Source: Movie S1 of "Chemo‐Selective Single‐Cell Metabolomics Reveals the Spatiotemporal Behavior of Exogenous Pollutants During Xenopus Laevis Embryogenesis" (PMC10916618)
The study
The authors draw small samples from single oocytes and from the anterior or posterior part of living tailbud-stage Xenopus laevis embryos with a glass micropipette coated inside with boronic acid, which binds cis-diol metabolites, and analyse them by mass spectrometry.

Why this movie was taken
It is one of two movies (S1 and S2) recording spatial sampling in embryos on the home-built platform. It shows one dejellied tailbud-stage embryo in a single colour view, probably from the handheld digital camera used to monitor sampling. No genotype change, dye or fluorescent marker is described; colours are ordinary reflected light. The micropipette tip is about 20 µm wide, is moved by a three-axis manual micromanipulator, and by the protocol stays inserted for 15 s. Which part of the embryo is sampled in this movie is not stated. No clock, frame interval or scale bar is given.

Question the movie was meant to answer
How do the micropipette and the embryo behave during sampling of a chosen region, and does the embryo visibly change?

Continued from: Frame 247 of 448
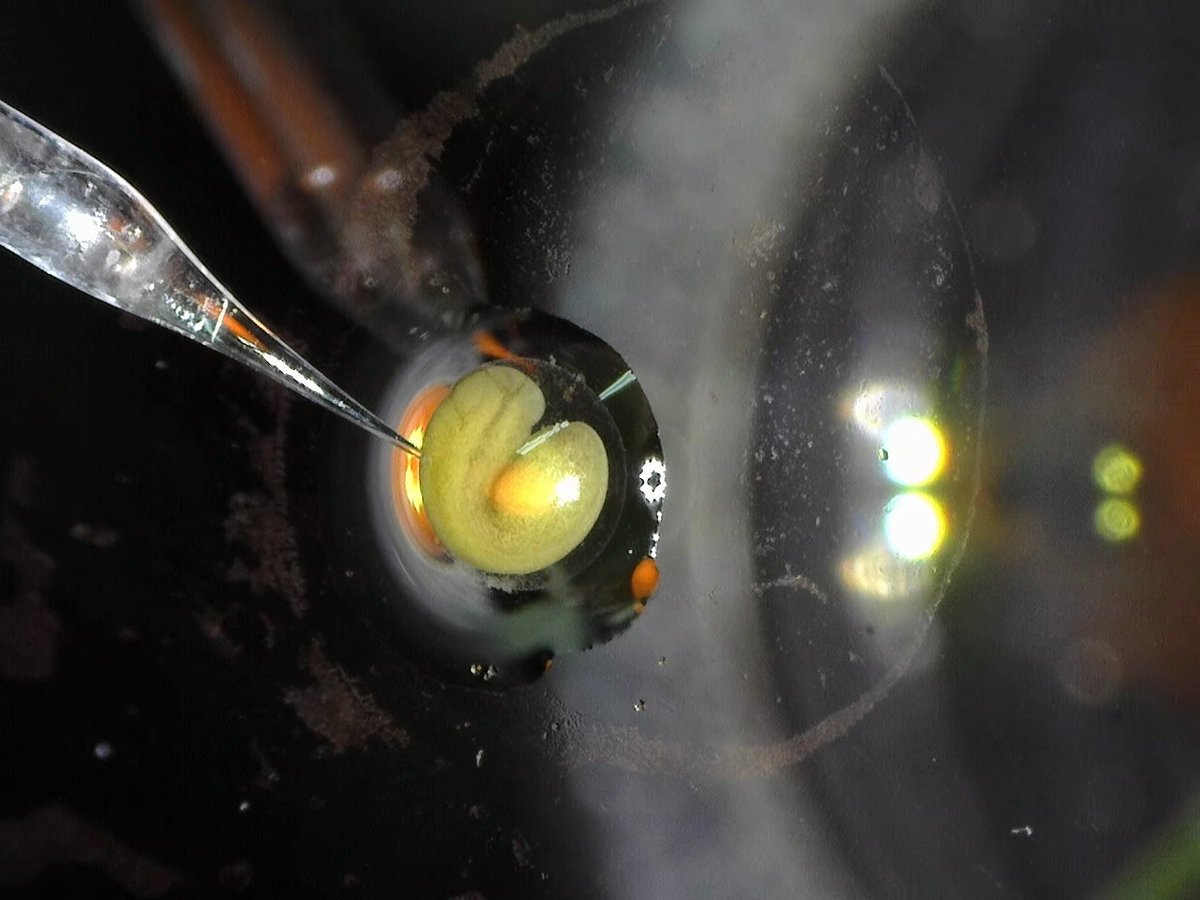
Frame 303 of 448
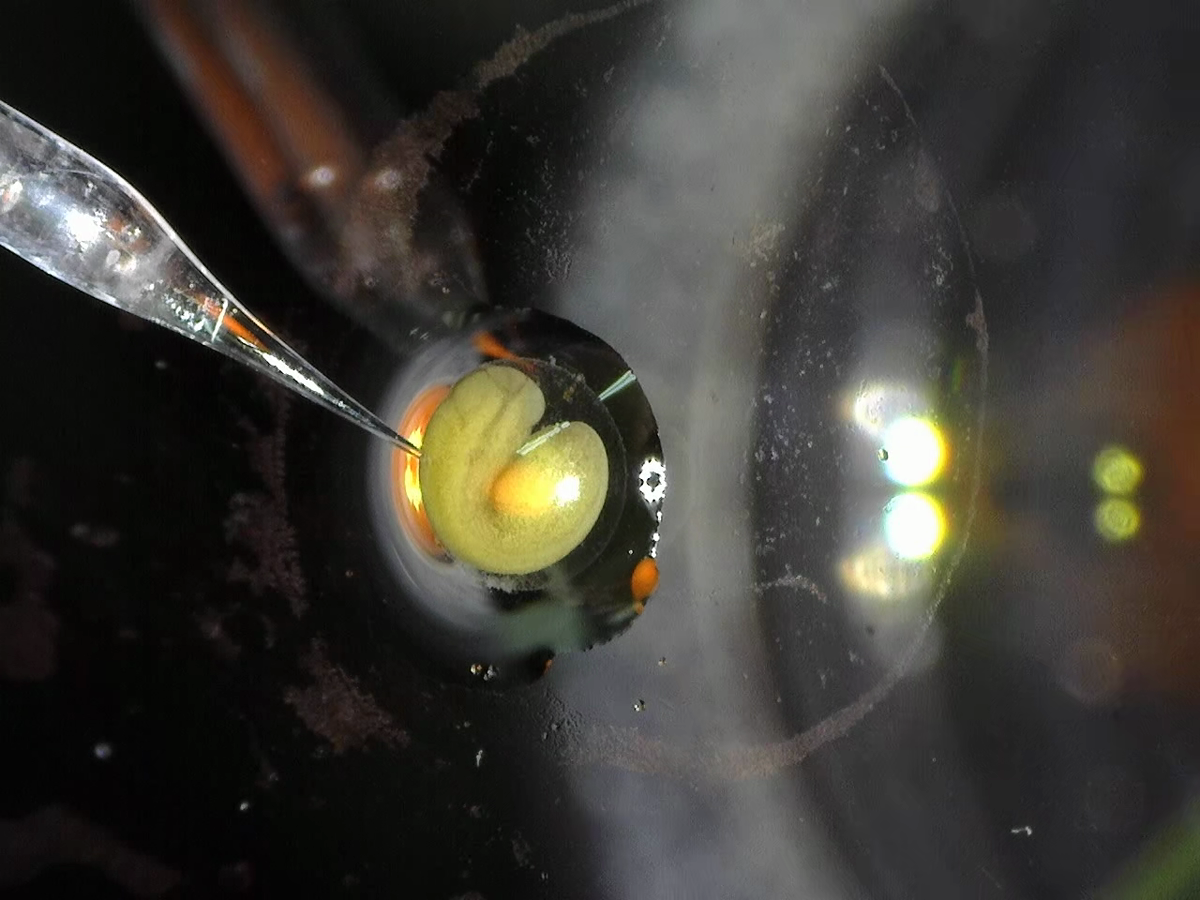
The embryo stays quiet with the pipette against, or in, its convex flank: it keeps its curl, and no flexion, yolk leak or collapse of the body appears. This fits the sampling hold suggested earlier, though without a clock its length cannot be compared with the 15 s protocol.

The line across the shaft does not move either. If it is a liquid meniscus, there is no visible net filling during this interval, so any capillary uptake was probably over early or is too small to see. If it is a feature of the glass, it says nothing about uptake. Binding of cis-diols to the boronic acid could continue without any flow.

The unchanged body size does not rule out sampling. A *Xenopus* embryo holds roughly a microlitre, so removing a tiny fraction would not visibly shrink it. The contact site remains hidden, so puncture is still unproven.

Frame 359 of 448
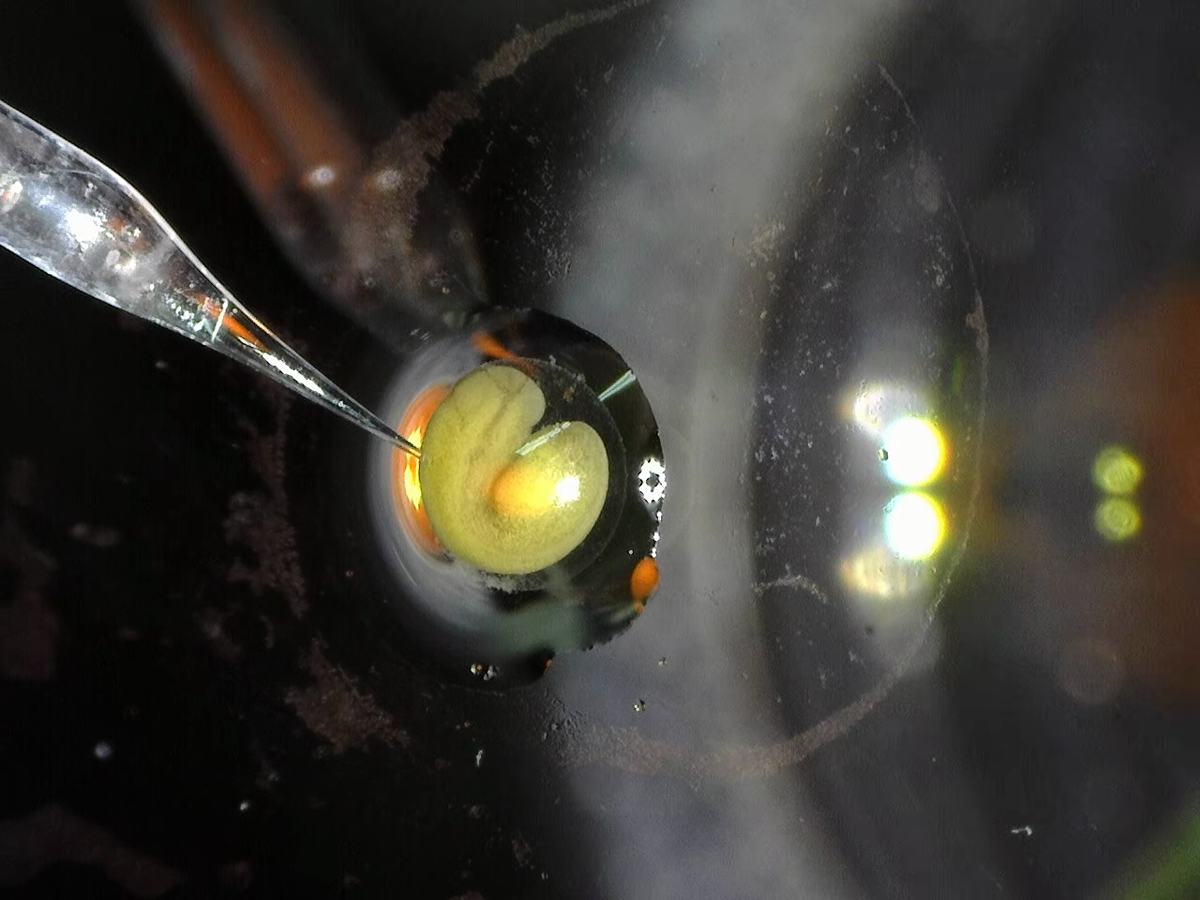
The embryo does not visibly change: it keeps its curl, smooth flank and position against the motionless pipette, which fits a continuing sampling hold.

The longer quiet stretch mainly argues against a slow, large leak. Yolk or cytoplasm escaping steadily past the glass should by now have built up as a cloud or bulge beside the flank, and none is seen, though the contact site itself stays hidden. Either the tissue seals closely around the tip or the tip has not gone through. The line across the shaft is also still in place, so there is again no visible filling.

Early wound responses could be under way without showing. In other work, wounded *Xenopus* embryonic epithelium raises its calcium within seconds and then gathers actin and myosin at the wound edge, but neither would be visible in reflected light without a reporter. Withdrawal remains the informative step.

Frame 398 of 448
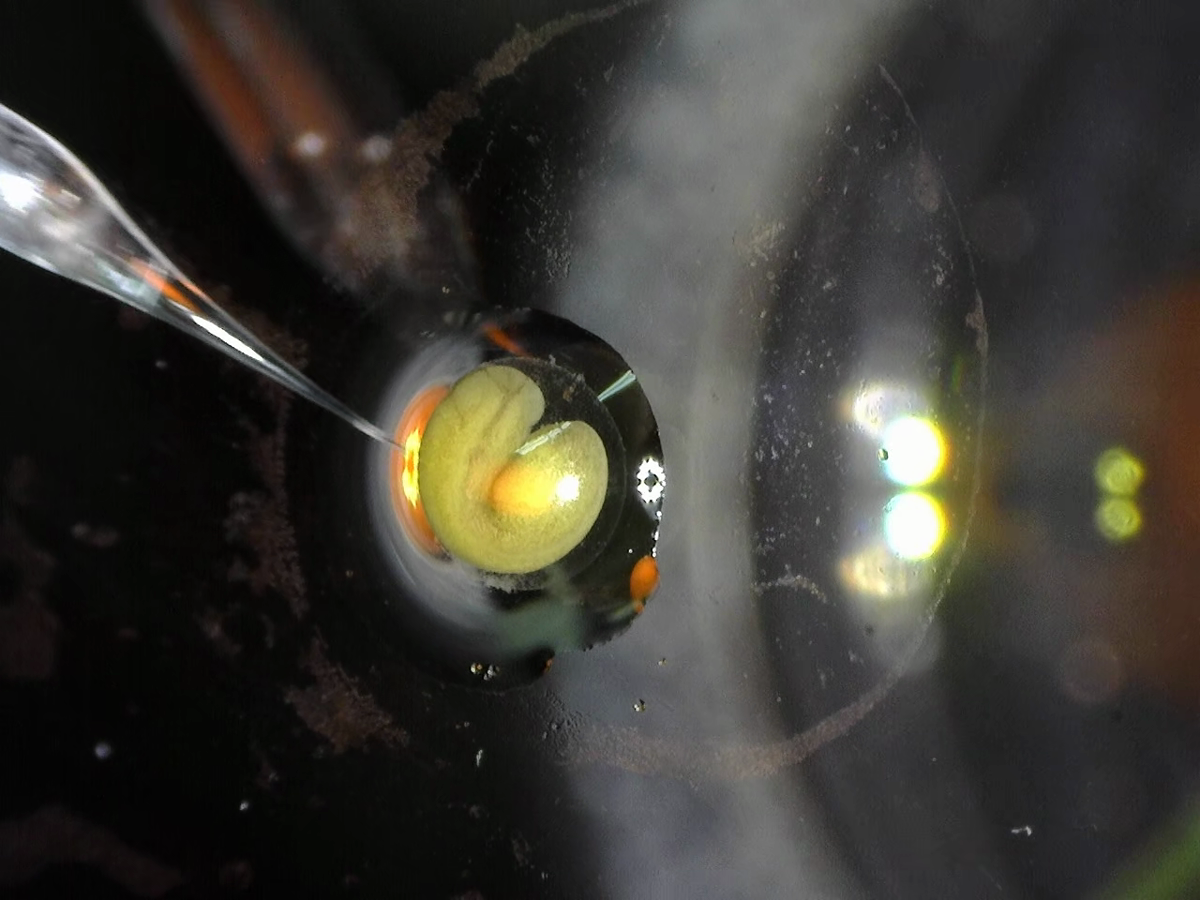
The embryo is released from the sampling pipette and shows no active reaction. After a hold of about 200 frames without movement, the tip pulls back abruptly along its entry path, at a steady speed like that of the approach, and by now has cleared the flank, ending near the outer edge of the fluid. A small glint reappears at the exit point and goes as the tip leaves. The flank eases outward after the glass by less than one per cent of the body's width, back to about its position before contact. A body still slightly displaced by the pipette would recoil like this once unloaded; a weak pull by envelope or fluid surface on the departing glass could add to it. No tissue is drawn out, so nothing clung strongly to the tip.

The exposed contact site is the test awaited earlier. The flank looks smooth there, with no yolk plume, bulge or collapse. If the tissue was pierced, the hole is probably near the tip's roughly 20 µm width, and elastic recoil of neighbouring cells could narrow it at once; active actin-myosin closure would need longer than this brief exposure. A tip that only pressed on the envelope would leave much the same picture, so puncture stays unproven. Motion blur hides the line in the shaft, so uptake cannot be judged.

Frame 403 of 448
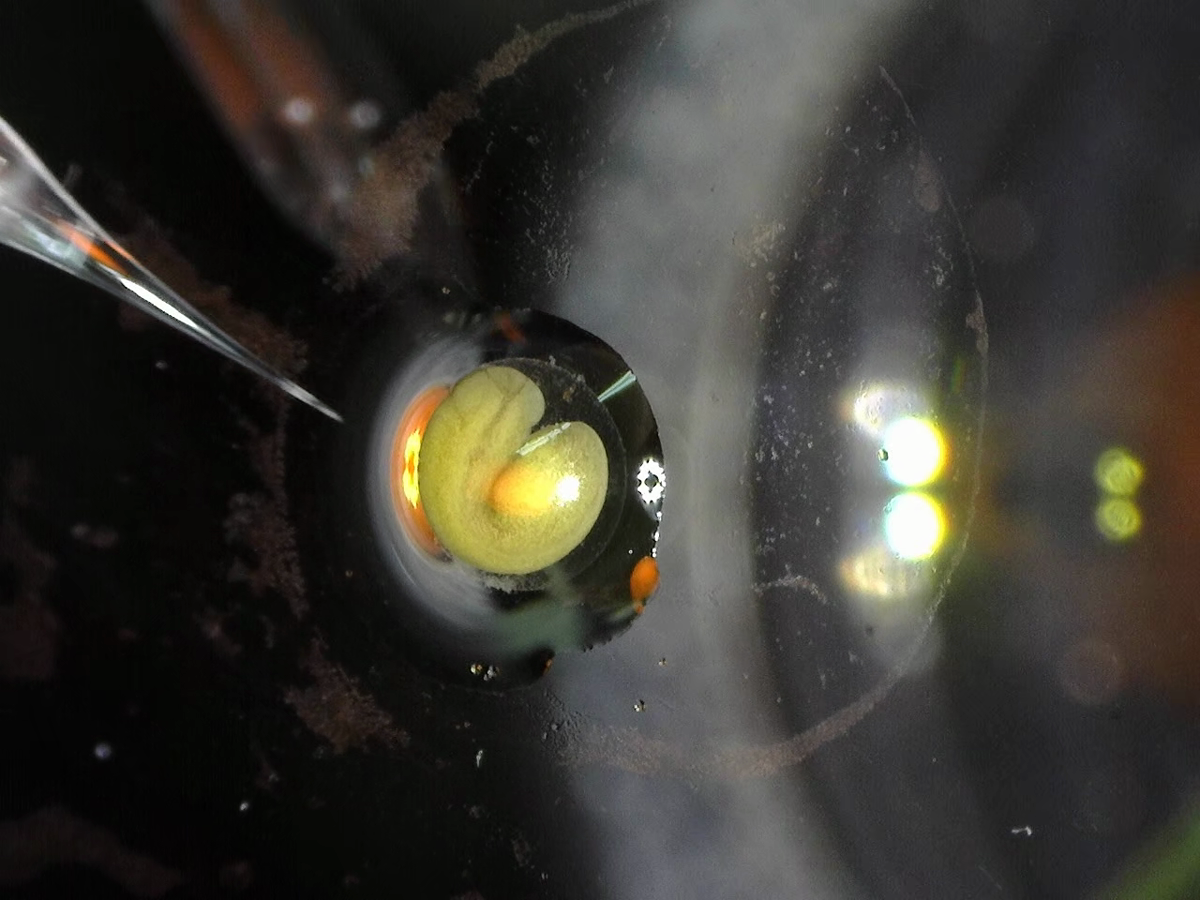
The embryo is now free of the sampling pipette and still shows no delayed reaction. The tip backs out steadily, leaving the fluid around the embryo and opening a clear gap, while the body keeps its position to well under one per cent of its width, its curl and its smooth flank. No strand of tissue or envelope stretches after the glass, so any seal around the tip let go cleanly. No yolk cloud appears at the contact site either, although fluid reflections partly hide it and a pore near 20 µm could go unseen.

The pipette itself has changed. Its paler end section is now about three times as long as on the approach, compared at the same place and speed, and is roughly as long as the part of the tip that went out of sight at the flank. The end has therefore probably been wetted, inside, outside or both, along the length that was immersed. It could hold sampled tissue fluid, but medium from around the embryo would look the same. The tint higher in the shaft was there before contact, so it is not evidence of uptake. If metabolites were taken, boronate binding would help retain cis-diols in the pipette, but only mass spectrometry could show this.

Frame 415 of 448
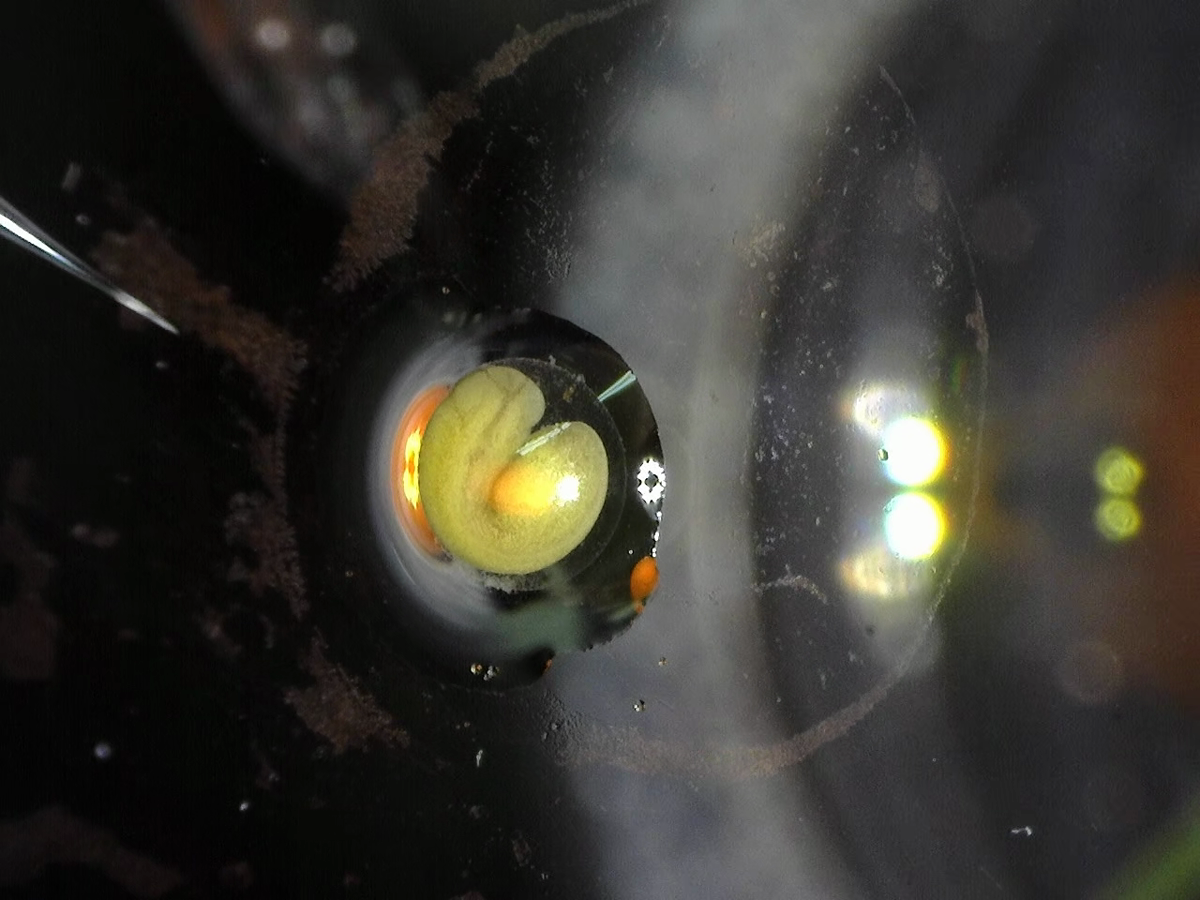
The embryo stays quiet as the pipette backs farther away at a steady rate. Its curl, smooth flank and clear envelope rim are unchanged, and no yolk cloud appears at the contact site. The longer exposure weakens the case for a wound still open and leaking freely, but not for a small pore that sealed or shrank at once, nor for contact without puncture. In hatchling *Xenopus* tadpoles, older than this embryo, a brief skin stimulus is followed by the first flexion after roughly 0.1 s (PMC6292811), so the absence of any flexion suggests that the swimming circuit is immature, the contact was too weak or the embryo is confined, rather than a delayed reaction.

The lengthened pale end section travels with the tip and keeps about the same length, so it belongs to the pipette rather than to a fixed background reflection. If it is a held fluid column, it is neither draining nor visibly moving up the shaft; a film on the outside of the glass is also possible. Since it was short before contact, it is unlikely to be a fixed feature of the glass, but tissue uptake cannot be told from picked-up medium.

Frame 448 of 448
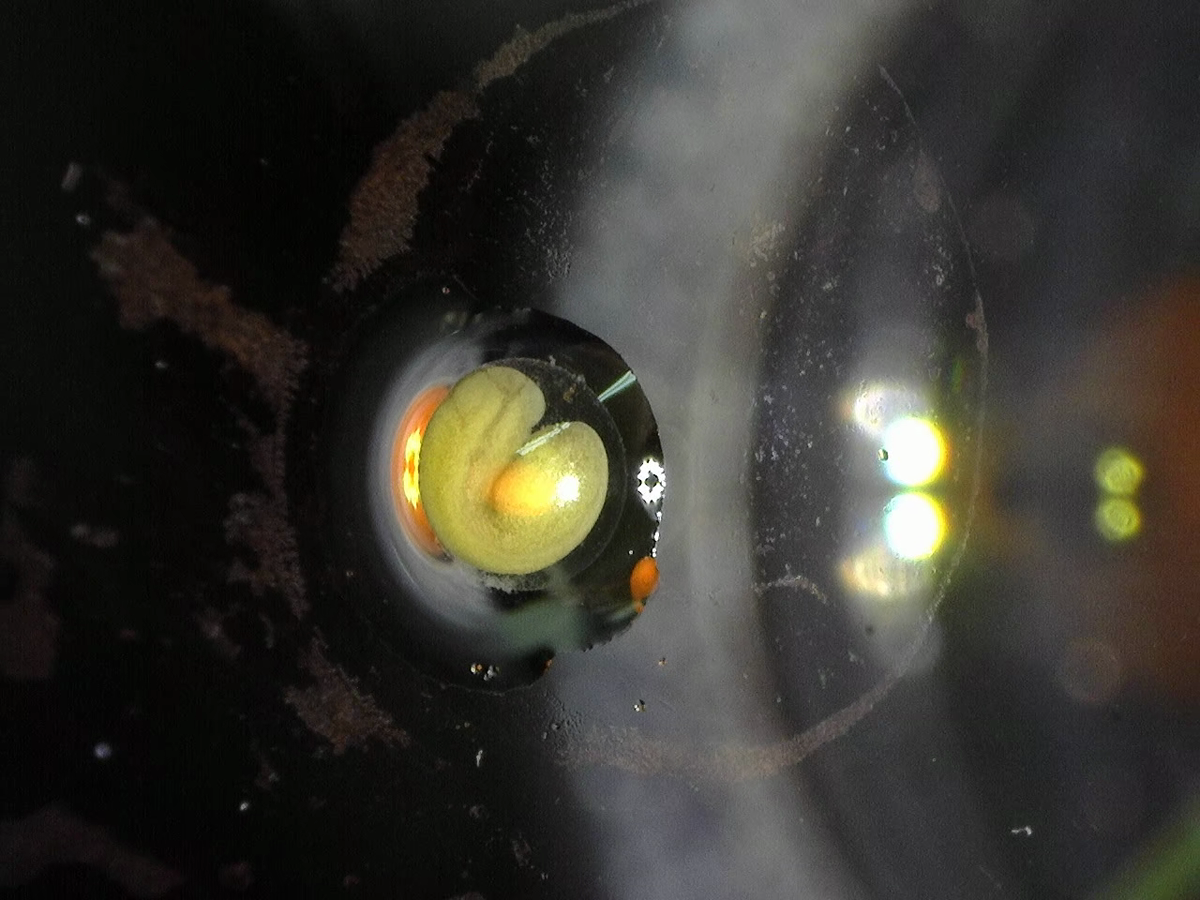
The embryo ends the movie as it has been since release: curled, smooth-flanked and quiet, with the envelope rim still standing off from the body. The sampling pipette backs out of view early in this interval, still at a steady pace, and no delayed flexion, yolk plume or bulge follows. The skin texture creeps by well under one per cent of the body width, about as much as before sampling, so it says little about wounding.

The answer is therefore limited: approach, holding and withdrawal cause no lasting visible deformation. If the flank was pierced, elastic recoil and yolk-rich cells probably kept the pore small. In other work, *Xenopus* embryonic epithelium draws wounds closed with an actin and myosin cable over minutes (PMC3820245), probably longer than this view after withdrawal. Contact without puncture would look the same. The pipette leaves with a longer pale end than it brought, which fits wetting, but neither tissue uptake nor cis-diol capture is shown, and survival would need later development to be followed.

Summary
A tailbud *Xenopus* embryo is a yolk-fed body covered by thin epidermis and, here, apparently still inside its vitelline envelope. To sample it, a pipette must load and pierce the envelope and skin, draw in a little fluid, and hold cis-diols as boronate esters. The movie has no clock, so times are frame numbers.

From frame 1 to about 160 the embryo sits curled and undisturbed, with no pipette in view; a straight streak in its cleft is probably a reflection. The pipette enters at about 161 and advances steadily to the edge of the surrounding fluid by 188. At 189 its tip is seen over the convex flank, then goes out of sight there while the shaft keeps advancing until 193, and the flank shifts by about two per cent of the body width. By 247 the flank has eased back at least halfway against a stationary shaft. The embryo then stays quiet until withdrawal starts near 395, when the flank recoils slightly outward. By 398 the tip has cleared the flank, and it leaves view by about 427. The embryo ends curled and smooth, with no visible yolk leak or flexion.

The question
The movie answers this partly. The pipette moves in at a nearly constant rate (161–192), loads the convex flank (190–193), holds still for about 200 frames (193–394) and withdraws at a similar steady rate (395–427). The companion movie shows a hold of similar length, which fits a timed sampling step, though the 15 s cannot be checked. The embryo is nudged, partly relaxes during the hold and recoils slightly on release. Comparing frames 1 and 448 shows no obvious lasting deformation, which answers the visible-change part fairly clearly at this scale.

Puncture is likely but not proven: the tip travels much farther than the flank yields, yet its end is hidden. Uptake of tissue fluid and cis-diol capture are not shown. The sampled region cannot be assigned as anterior or posterior, and survival is not followed.

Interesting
First, the flank yields and then partly recovers while the shaft stays fixed (190–247), so slight withdrawal is not the cause. Envelope and epidermis may recoil after breakthrough, or tissue may creep around a pressing tip; the fluid surface settles at the same time and could mimic part of this. Confidence in breakthrough is moderate. A side view with a membrane label and a force-sensing pipette would separate these.

Second, the pipette's pale end is about three times longer after withdrawal (403) than at the same place on approach (183). It was probably wetted along the immersed length. I am fairly sure of the change and unsure whether the fluid is tissue or medium. A dye in the medium, and a mock dip beside the embryo, would tell.

Third, the embryo neither flexes nor visibly drifts within its envelope. Its touch circuit may be immature, or it may be confined or weakly stimulated. The stillness is clear, the cause is not. Exact staging, stroking siblings with a hair, and high-speed imaging of epidermal cilia would test this.

Fourth, the embryo carries little dark pigment. It could come from an albino or pale clutch, or have reduced melanin for another reason, possibly chemical exposure if it was treated; lighting may contribute. I am moderately sure of the paleness and unsure of the cause. Parental genotype and untreated siblings under the same lighting would help, followed to later melanophore stages.

